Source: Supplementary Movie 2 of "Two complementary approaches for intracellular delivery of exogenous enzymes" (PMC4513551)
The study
The authors test ways of getting active enzymes into cultured cells, including the transfection reagent lipofectamine 3000 (LF3000), and assay what the enzymes do inside. One enzyme is BLF1 (Burkholderia lethal factor 1), which acts on the translation initiation factor eIF4A.

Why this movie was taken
To follow living mouse neuroblastoma N2a cells over days after adding 30 nM BLF1 together with LF3000; the companion movie has LF3000 without BLF1. It is a single greyscale transmitted-light view with no fluorescent marker, from a JuLI FL live cell movie analyser at 37 °C. Images were taken every 20 min for 68 h after protein application. Many frames in the file are repeats. No clock or scale bar is visible in the frames supplied.

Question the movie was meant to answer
How do the number, shape and integrity of the cells behave over about three days under this treatment?

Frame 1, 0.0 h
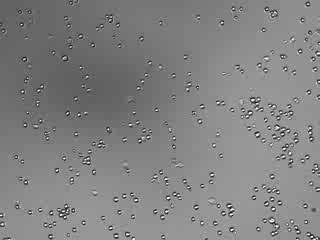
These are mouse neuroblastoma N2a cells, a neural crest-derived tumour line that normally settles on the dish, flattens, extends short processes and divides roughly daily. All of that depends on continuous protein synthesis, in which the helicase eIF4A unwinds the 5′ ends of mRNAs so that ribosomes can load and scan. In other work, BLF1 deamidates a single glutamine of eIF4A (Gln339), turning it into an inhibitor of translation initiation. BLF1 enters these cells poorly by itself, so LF3000 is meant to carry it across the membrane; because it is a catalyst, a few delivered molecules could disable many eIF4A copies. If this is the enzyme-treated dish, as seems likely, the movie asks whether growth stalls and cells eventually die.

At the start the population is sparse and barely spread. Most cells are round and strongly refractile, alone or in loose clusters, with only a few flatter, paler cells and no clear neurites. Their crisp, bright outlines suggest largely intact cells, although transmitted light cannot prove viability. The rounding is too early to blame on translational arrest; probably the cells were recently plated or are weakly attached. Whether they now spread and multiply is the first test.

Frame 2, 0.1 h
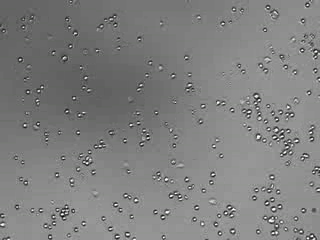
The N2a cells are still alone with their adhesion machinery at this stage: they shift and regroup locally, but have not begun to spread as a population. In the crowded patch, several round cells move by about a cell diameter and form new contacts, while many isolated cells and small groups nearby barely move. Such uneven displacement argues against simple stage drift. It fits weakly anchored cells that crawl a little or are nudged by medium and neighbours; these frames cannot separate the two. The few flattened cells stay flat, and I see no clear division, neurite growth or lysis.

Because images were taken every 20 min, the real gap is probably longer than the labelled 0.1 h, but it is still early. If BLF1 is present, lipid complexes are probably still binding and being endocytosed. Even prompt eIF4A deamidation would leave existing proteins in place, so the persistent rounding still says nothing about translation.

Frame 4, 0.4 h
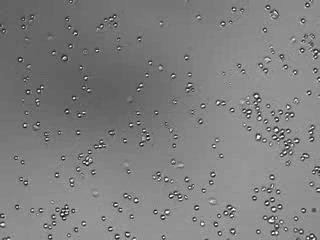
The N2a cells cannot have changed here, because these frames repeat the image from the previous step. Round cells, loose clusters and the few flattened cells keep exactly the same positions and neighbours, even in the crowded patch where cells had just regrouped. The slightly cleaner outlines are a compression effect, not a change in membranes or refractility.

The stillness therefore says nothing about adhesion or motility: with pictures taken every 20 min, no biological time has passed. Nor does it test BLF1, since any enzyme delivered by now would probably have had too little time for lost eIF4A activity to deplete existing proteins and alter cell shape. The useful comparison is still ahead, when untreated N2a cells would normally multiply.

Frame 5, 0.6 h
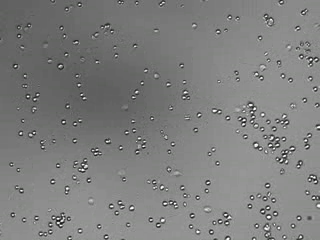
The N2a cells are making small local adjustments, still without spreading or multiplying. Nearly every cell, clustered or isolated, has moved by the same amount in the same direction, so this is the dish shifting under the optics, not migration. Because neighbours largely kept their spacing through that shift, the round cells are probably resting on or lightly held by the substrate, not floating freely.

Once the shared shift is discounted, a few cells in the crowded patch have moved by a fraction of a diameter against their neighbours. Just beside the patch, an elongated cell in a small group now looks rounder. Weak adhesion and cortical tension could explain both, although a slight change of focus or tilt could also alter an outline. I see no convincing division, neurite or lysis.

Persistent rounding remains uninformative about BLF1: existing proteins should still sustain the cells even if some eIF4A has already been inactivated.

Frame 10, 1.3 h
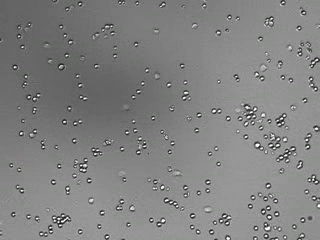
The N2a cells are now drawing together while remaining round, so cell-cell contacts are forming faster than flattening on the dish. Within the crowded patch, loosely spaced cells close into tight knots and short rows, and nearby pairs and strings tighten too. Different cells move in different directions, so this goes beyond a shared dish shift. Weakly anchored cells probably crawl or drift until they touch; whether adhesion molecules such as cadherins then hold them cannot be seen here.

A few cells lose their smooth outline. Two in the patch and a small group left of the dish's centre become lobed and granular, and the earlier of these changes persists, which argues against flicker. Blebbing with early injury is plausible, perhaps from plating or lipid stress, but protrusions during attachment could look similar. Near the upper edge, a large body resolves into a cluster of smaller round cells; division or separating overlapping cells both fit. Such scattered changes are not yet evidence of BLF1 action.

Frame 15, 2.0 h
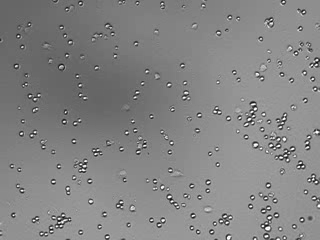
The N2a cells keep exchanging neighbours while staying round, so their contacts are weak and reversible. Within the crowded patch, cells realign into a short column, while a touching pair just above it and a string near the right edge come apart. Loosely anchored cells probably roll or crawl, and adhesion has not yet locked them in place.

Beside the patch a pair becomes a compact trio, and below it a lobed body resolves into three rounded cells. Division is possible, which would mean the cell cycle is still running, but no cleavage furrow is clear and overlapping cells could separate the same way.

The lobed cell in the patch broadens, then turns paler and more compact, while another at the right edge becomes knobbly. Such reshaping fits blebbing or early attachment. One pale cell at upper left becomes broader and more irregular, perhaps starting to spread. None of this yet separates BLF1 action from post-plating behaviour.

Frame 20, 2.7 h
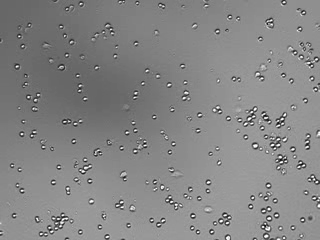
The N2a cells keep making and breaking contacts, and a few spread cells now pull back into spheres. A flat, pale cell below the dish's centre rounds up in steps into a bright, refractile body, and a pale cell above the centre also becomes compact. Other flat cells stay unchanged, so a focus shift is unlikely. Both mitotic rounding, with focal adhesions released and the actomyosin cortex stiffened, and detachment through injury would look like this; two daughters would settle it.

Contacts remain loose. An elongated body leaves the top of the column in the crowded patch, appears as an unequal doublet, then joins neighbours in a short chain. It may be dividing or may be two cells separating. At left, two pairs merge into a row of four.

A smooth cell near the lower edge becomes lobed, possibly through division or blebbing, while the knobbly cell at the right edge smooths, so such shapes need not signal death. There is still no broad spreading and no clear BLF1 effect.

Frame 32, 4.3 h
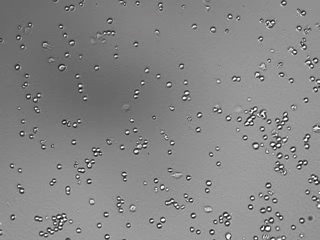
The N2a population remains rounded, but at least some cells are probably completing division. In the loose group below the crowded patch, one round cell resolves into two smaller touching cells that then persist as a pair. A lone cell at lower left likewise becomes a doublet. Cytokinesis fits better than chance meeting because no neighbour supplies the extra cell, although I see no cleavage furrow. Such divisions would not exclude BLF1 action: cells already committed to mitosis can finish it using existing proteins.

The bright body that had rounded up below the centre leaves no clear extra daughter, so its rounding did not demonstrably lead to division.

Adhesion stays reversible: the upper-left cluster opens into a separate cell and a short row, and cells leave the crowded patch. One body there becomes strongly lobed, while a right-edge cell extends and withdraws irregular projections. Active cortical remodelling, blebbing or early attachment could explain both. A few upper-left cells look flatter, but broad spreading has not begun.

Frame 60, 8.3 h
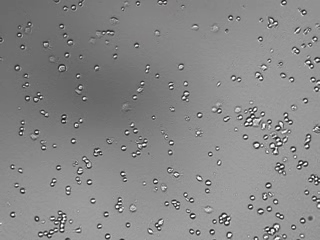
At least some N2a cells are now gaining traction on the dish, while most stay round. Near the upper edge, two refractile cells become broad and pale, and a flat, irregular sheet appears in the crowded patch beside elongated neighbours. Adhesion followed by actin-driven spreading would thin these cells and lower their contrast. Swelling or membrane failure could also make a cell pale, so some may be injured. One cell beside the flat cell below centre elongates and travels several diameters to a round pair, then draws away again, which suggests active crawling.

That flat cell itself holds its shape for hours, then retracts into a small bright body with a tail, so spreading is reversible. Left of the patch, a smooth sphere becomes a knobbly, lobed body and does not recover; sustained blebbing, possibly early apoptosis, is likely. Near the centre, two single cells become doublets, probably by division. Growth, spreading and injury occur side by side, so the cells are not uniformly arrested. Their total number is nevertheless flat, while the companion culture, presumably given LF3000 alone, already holds about a third more cells by the same time, so net growth is lagging early.

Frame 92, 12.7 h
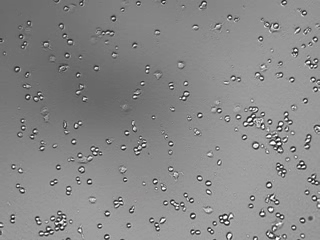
More N2a cells are trying to adhere, but their spreading is patchy and reversible. Several isolated refractile spheres, including one left of the crowded patch, become broad and pale within about an hour. Some then turn angular, as expected if actin-driven protrusions are pulling on new adhesions. A pale disc near the upper edge sends out short projections while its body brightens, and below the centre and at lower left other cells carry thin processes, so these cells are probably alive.

The sheet in the patch contracts into a bright body, then broadens again over about three hours. Lysis cannot explain that recovery; mitotic rounding could, but no two daughters are clear. By contrast, a smooth pale disc just left of the patch fades steadily, so membrane failure or extreme flattening remains possible there.

A few single cells at left become doublets, probably by division. The knobbly body left of the patch has become more compact, making my apoptosis reading less secure. Such divisions show that the cell cycle is not blocked everywhere, but they are too few to raise the total, and most cells remain round. The companion culture, presumably LF3000 alone, has grown by about 40% by this time although many of its cells are also round, so roundness by itself does not mark arrest.

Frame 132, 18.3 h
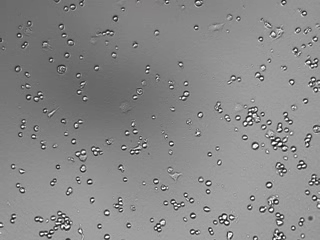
The N2a cells are cycling between spreading and rounding, and few keep a foothold. Several pale, flattened cells, among them one left of the crowded patch and two near the lower edge, contract into small refractile spheres. A star-shaped cell at lower right holds its spread form for about two hours before pulling in. Since pale discs recover smooth, bright outlines, most were not lysed. Probably new adhesions fail to mature against actomyosin tension; mitotic rounding could explain some cases, but clear daughter pairs are mostly missing.

Two cells do better: one below the centre stays angular for hours, and one near the upper edge remains broad. Another, beside the patch, goes from disc to star to spindle, then rounds and ends lobed, by blebbing or division. At upper left a cell becomes a large granular sphere, possibly swollen.

Staying round is not in itself abnormal here, because many cells in the companion culture, presumably LF3000 alone, are also compact at 18 h. The difference is number: that culture has grown about 1.7-fold, while this one has gained almost nothing. Failing attachment or lipid stress alone therefore explains the stall poorly, and reduced protein synthesis explains it better.

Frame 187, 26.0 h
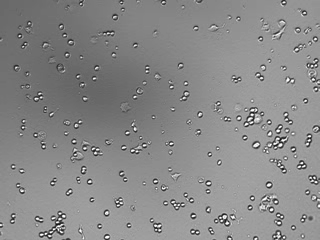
At least one N2a cell still completes the whole division cycle, although the population does not expand. Near the right edge, above the crowded patch, a cell flattens into a polygon at about 23 h, rounds into a refractile sphere by 25.0 h and is two touching cells at 25.3 h. The pair persists, and one member is already turning angular at 26.0 h. Spreading, mitotic rounding and cleavage in that order mean this cell kept enough cyclins and cortical machinery to divide.

Other cells only remodel. Beside the small group at lower right, a round cell extends a fan-like front, pulls back into a sphere, then spreads again. A cell in the crowded patch stays triangular for about four hours before rounding, the angular cell below centre persists, and a cell near the upper right stretches into a broad spindle. A small left-side sphere lengthens and pinches from 25.7 h, too recently to call a division.

Injury is also visible. At the right edge a cell swells within about an hour into a large, thin-walled sphere and loses contrast, as in osmotic failure, and a bright cell right of the angular one turns lastingly pale and granular. The granular sphere at upper left shrinks to a smoother oval, so swelling there is less likely.

The companion culture, presumably LF3000 alone, has about doubled by now. Growth is therefore failing here for a reason other than lipid exposure alone, consistent with reduced translation.

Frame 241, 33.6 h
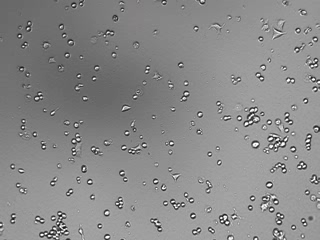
A minority of N2a cells now hold firmer footholds, while the rest stay round and the population still does not expand. Near the upper right the spindle broadens into a three-pointed cell and its pale neighbour becomes angular. The cell near the upper edge draws out several thin processes, and the angular cell below centre persists. These shapes suggest actomyosin pulling between adhesions that have lasted hours.

Elsewhere adhesion still fails. A disc that stayed flat above the centre until about 30 h contracts within roughly an hour into a bright wedge, so it was not lysed. In the crowded patch one cell fans out and then narrows, and a new spindle appears. The left-side cell that had pinched is a single sphere again by 27.1 h, so it had not divided.

Injury strikes abruptly. At lower right a large smooth sphere collapses between 27.1 and 27.4 h, a single imaging step, into a smaller lobed body that never separates into two cells, and the neighbour below it becomes lobed by 32.3 h. Sudden shrinkage with blebbing fits apoptosis. A sphere near the lower edge turns lastingly pale and granular at about 29 h, and the large upper-left cell shrinks to a small, lobed, granular body. With division rare and loss scattered, number stays flat while the companion culture, presumably LF3000 alone, is up about 2.5-fold, which favours translational loss over lipid or attachment effects.

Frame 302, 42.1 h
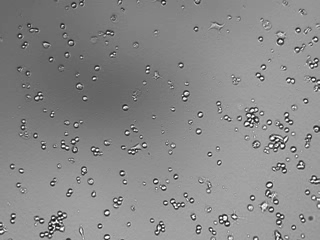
The N2a cells that had held the firmest footholds are now losing them, while scattered injury builds up and the population still does not expand. Near the upper right, the three-pointed cell and its neighbour round up by about 38 h. One then spreads again, so its adhesion and actin machinery still work. The angular cell below the centre, stable for over a day, shrinks to a small sphere without clear daughters. Proteins lost to slowed synthesis, including integrins or matrix, could weaken such adhesions, but this is a guess. The loss is not uniform: the cell near the upper edge keeps its spread form, and the star-shaped cell at lower right relaxes into a smooth pale disc at 35.8 h and sends out points again within about an hour.

Just left of the crowded patch, a large smooth sphere turns lobed and granular within about 1.4 h and never recovers, which suggests apoptotic blebbing. Other cells near the top also become lastingly pale and granular. Rising injury and flat numbers fit BLF1 action. Delayed lipid toxicity could add to the injury, but the companion culture, presumably LF3000 alone, has grown nearly threefold by this time, so lipid alone does not stop growth.

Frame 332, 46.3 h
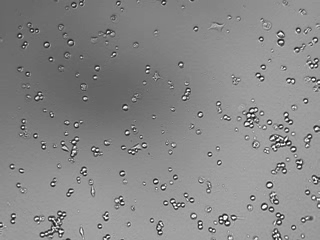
The N2a cells still deform vigorously, but little of this is secure division. In the pair just right of the centre, the larger cell turns lobed and stretched from about 43.5 h. At lower left a large sphere elongates into a rod from about 44.2 h, swings and bends, and is three-lobed at 46.3 h. Neither settles into two round daughters, so violent cortical contraction or failed cytokinesis fits better than completed division. A sphere at the lower edge is a better candidate: it lengthens at 45.3 h and is a touching pair from 46.0 h, although a second cell could have entered from outside the view. If it divided, that cell either escaped BLF1 or was only partly inhibited.

Adhesion keeps turning over. The star-shaped cell at lower right now retracts over about 1.5 h into a bright, smooth sphere, and the angular cell near the upper right also contracts. The cell near the upper edge stays spread, while a sphere at lower left stretches into a lasting spindle.

At upper left, three refractile spheres become pale and granular, suggesting injury. This uneven loss could reflect variable delivery of enzyme between cells, with some added lipid stress.

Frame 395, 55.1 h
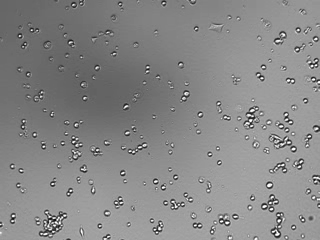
The N2a cells still generate force, but they spend it pulling on one another as footholds on the dish fail. The lower-left cluster compacts, stretches into two arms by 50.7 h, then draws together again by 52.2 h, as expected if neighbours crawl and contract while bound together. In the group left of the centre, an elongated cell spans its neighbours before they bunch into a knot. The star-shaped cell above the centre narrows to a spindle and rounds by 53.7 h, and a wedge-shaped cell below the centre also retracts into a row of spheres. The cell near the upper edge stays spread. Contractility can outlast growth: in other neuroblastoma cells, 24 h of BLF1 sharply lowers CDK4 and MYCN but spares RhoA and tubulin [PMC6071135].

The two cells that had looked ready to divide go back to single bodies. The lobed rod at lower left is one small sphere by 47.0 h, and the stretched cell right of the centre is again one large cell beside its small partner by 47.7 h. Failed cytokinesis or reversible blebbing would do this.

Injury keeps accumulating: several refractile spheres at upper left and upper right become pale and granular, and a large pale disc at upper right breaks into lobes. No net growth is evident, which fits translational loss.

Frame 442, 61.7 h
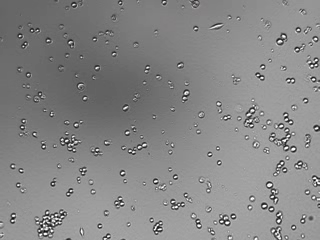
Few N2a cells now hold a spread shape, and even the firmest foothold is narrowing: the cell near the upper edge keeps its broad, cornered form to 57.2 h, pulls in one side by 57.5 h to become triangular, and is a spindle by 58.6 h. It probably releases lateral adhesions abruptly while its two ends stay anchored. In the crowded patch, elongated cells round up by 57.4 h, and at upper left a wedge-shaped cell becomes a sphere. A large granular disc there contracts into a bright sphere, so pallor alone did not mean death.

Injury is clearer elsewhere. Left of the patch, a refractile sphere turns irregular, then pale and granular by 58.5 h, and stays so, fitting blebbing followed by membrane failure. Several cells below the centre also lose refractility, and one at left becomes large and pale, possibly swollen.

Two left-side groups merge, so motility persists, but I see no secure division. Progressive loss of spread cells and refractility fits failing protein synthesis, though lipid toxicity may contribute to the injury.

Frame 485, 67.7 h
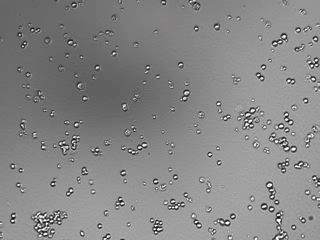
By the end of the recording, the N2a cells have lost their most durable foothold. The spindle near the upper edge shortens at 62.4 h, is round by 63.1 h and stays a single refractile sphere, so its last adhesions probably gave way without mitosis. The spindle at lower left also shortens to an oval.

Death probably continues cell by cell: a sphere at the right edge turns lobed by about 63.7 h, then pale and granular from 64.6 h onward, fitting blebbing followed by membrane failure. Another left of the centre becomes a lasting pale disc.

Some cells still work. At upper right, a large sphere elongates and turns lobed at 62.8 h, then gives way at 63.1 h to two unequal bodies that, apart from a spell of overlap, remain a pair to the end. This is probably a late division, although failed cytokinesis has looked similar in other cells. The lower-left cluster loosens while a group above it splits.

Over nearly three days, scarce division and accumulating injury left cell number about level, while the companion culture, presumably LF3000 alone, grew more than fourfold from a similar start. That contrast makes lipid toxicity or poor attachment insufficient as the main cause and fits BLF1 inhibition of translation. The stage it blocks cannot be read from shape alone.

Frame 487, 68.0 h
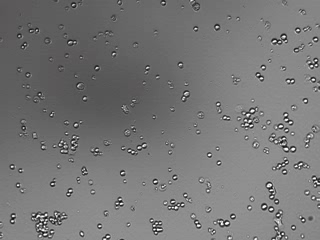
The N2a cells end the recording still mechanically active, while injury continues one cell at a time. Left of the centre, a smooth refractile oval becomes a knobbly, granular body in what is probably a single 20 min step. Such abrupt, whole-surface lobing fits actomyosin-driven blebbing in early apoptosis, although with no later frame I cannot say whether it recovers.

In the column at lower right, a bright elongated cell becomes broad, pale and pointed. Rapid spreading fits its corners, but membrane failure could also make it pale. If it is spreading, adhesion can still form this late, even though the longest-lived footholds have gone. In the left-side clusters, angular bodies resolve into separate spheres as they contract or lose contacts, and a compact group at right opens into a chain. These are probably cells rearranging, not dividing.

The whole last image is slightly darker, so a small general loss of brightness is not injury. Most other cells are unchanged, and the decline remains asynchronous, as uneven BLF1 delivery would produce; uneven lipid stress may add to it.

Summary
N2a cells multiply only while protein synthesis replaces what they use. In other work, BLF1 deamidates eIF4A and blocks translation initiation; in other neuroblastoma cells, 24 h of BLF1 sharply lowers the growth proteins CDK4 and MYCN but spares RhoA and tubulin [PMC6071135]. Growth should then fail before contractility does.

That is broadly what happens. The cells began round and weakly held, exchanging neighbours over the first hours. From about 4 h a few single cells became lasting doublets, probably by division. Between 8 and 46 h a minority flattened, became angular or drew out processes, but most contracted again into refractile spheres. One cell near the right edge spread, rounded and split into two at 25.3 h. Other cells that stretched or pinched at 26 h and 43 to 46 h went back to single bodies. The most durable spread cell, near the upper edge, lost a side at 57.5 h, was a spindle by 58.6 h and was round by 63.1 h.

Injury was scattered early and accumulated after about 26 h, with cells blebbing, collapsing or turning lastingly pale and granular. At 68.0 h most cells were still round, and many had lost refractility.

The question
The movie answers the descriptive question. Cell number stays about level from 2.0 to 68.0 h: automatic counts end within about 15% of where they began, and persistent dead-looking bodies are included. In the companion movie, presumably LF3000 alone, the same counts rise about 1.3-fold by 8 h, twofold by 26 h and more than fourfold by the end, from a similar start. Shape is less decisive, because many companion cells are also round through the first day; here spreading stays patchy and the longest-lived spread cells are round by 68.0 h. Integrity declines unevenly, with many more pale, granular cells at 46.3 and 68.0 h than at 2.0 h, though transmitted light cannot prove death.

The contrast supports BLF1 as the reason growth stops and makes lipid toxicity or poor attachment insufficient by themselves. It is one dish of each kind, neither file is labelled, and translation was not measured here. Whether BLF1 also kills these cells is open: in human neuroblastoma lines it caused apoptosis where MYCN was amplified and only stopped growth where it was not [PMC6071135].

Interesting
Clustered cells may fare better. The area covered by the lower-left cluster and its close neighbours grows about 1.5-fold from 2.0 to 68.0 h, against about 1.1-fold for the whole field, with no obvious influx, while many isolated cells at upper left become pale. Contacts could support survival or limit uptake; confidence is low to moderate. Cell tracking, a viability dye and labelled BLF1 at several plating densities would separate these.

Injured cells persist as intact-looking remnants. Pale, granular bodies at upper left keep their places from 46.3 to 68.0 h. This could mean membrane failure or late apoptosis without clearance, since no phagocytes are expected in this culture. I am fairly sure of the persistence, but not of the death pathway. Annexin V, propidium iodide and a caspase inhibitor would test it.

Some cells seem to start dividing and then give up. A left-side cell at 26 h, one at lower left and one right of the centre stretch or become lobed, then return to one body within one to four hours. Failed cytokinesis for want of newly made proteins is one guess; reversible blebbing is another. DNA and membrane labels would show whether such cells end with two nuclei, and catalytically inactive BLF1 would show whether the enzyme's activity is needed.

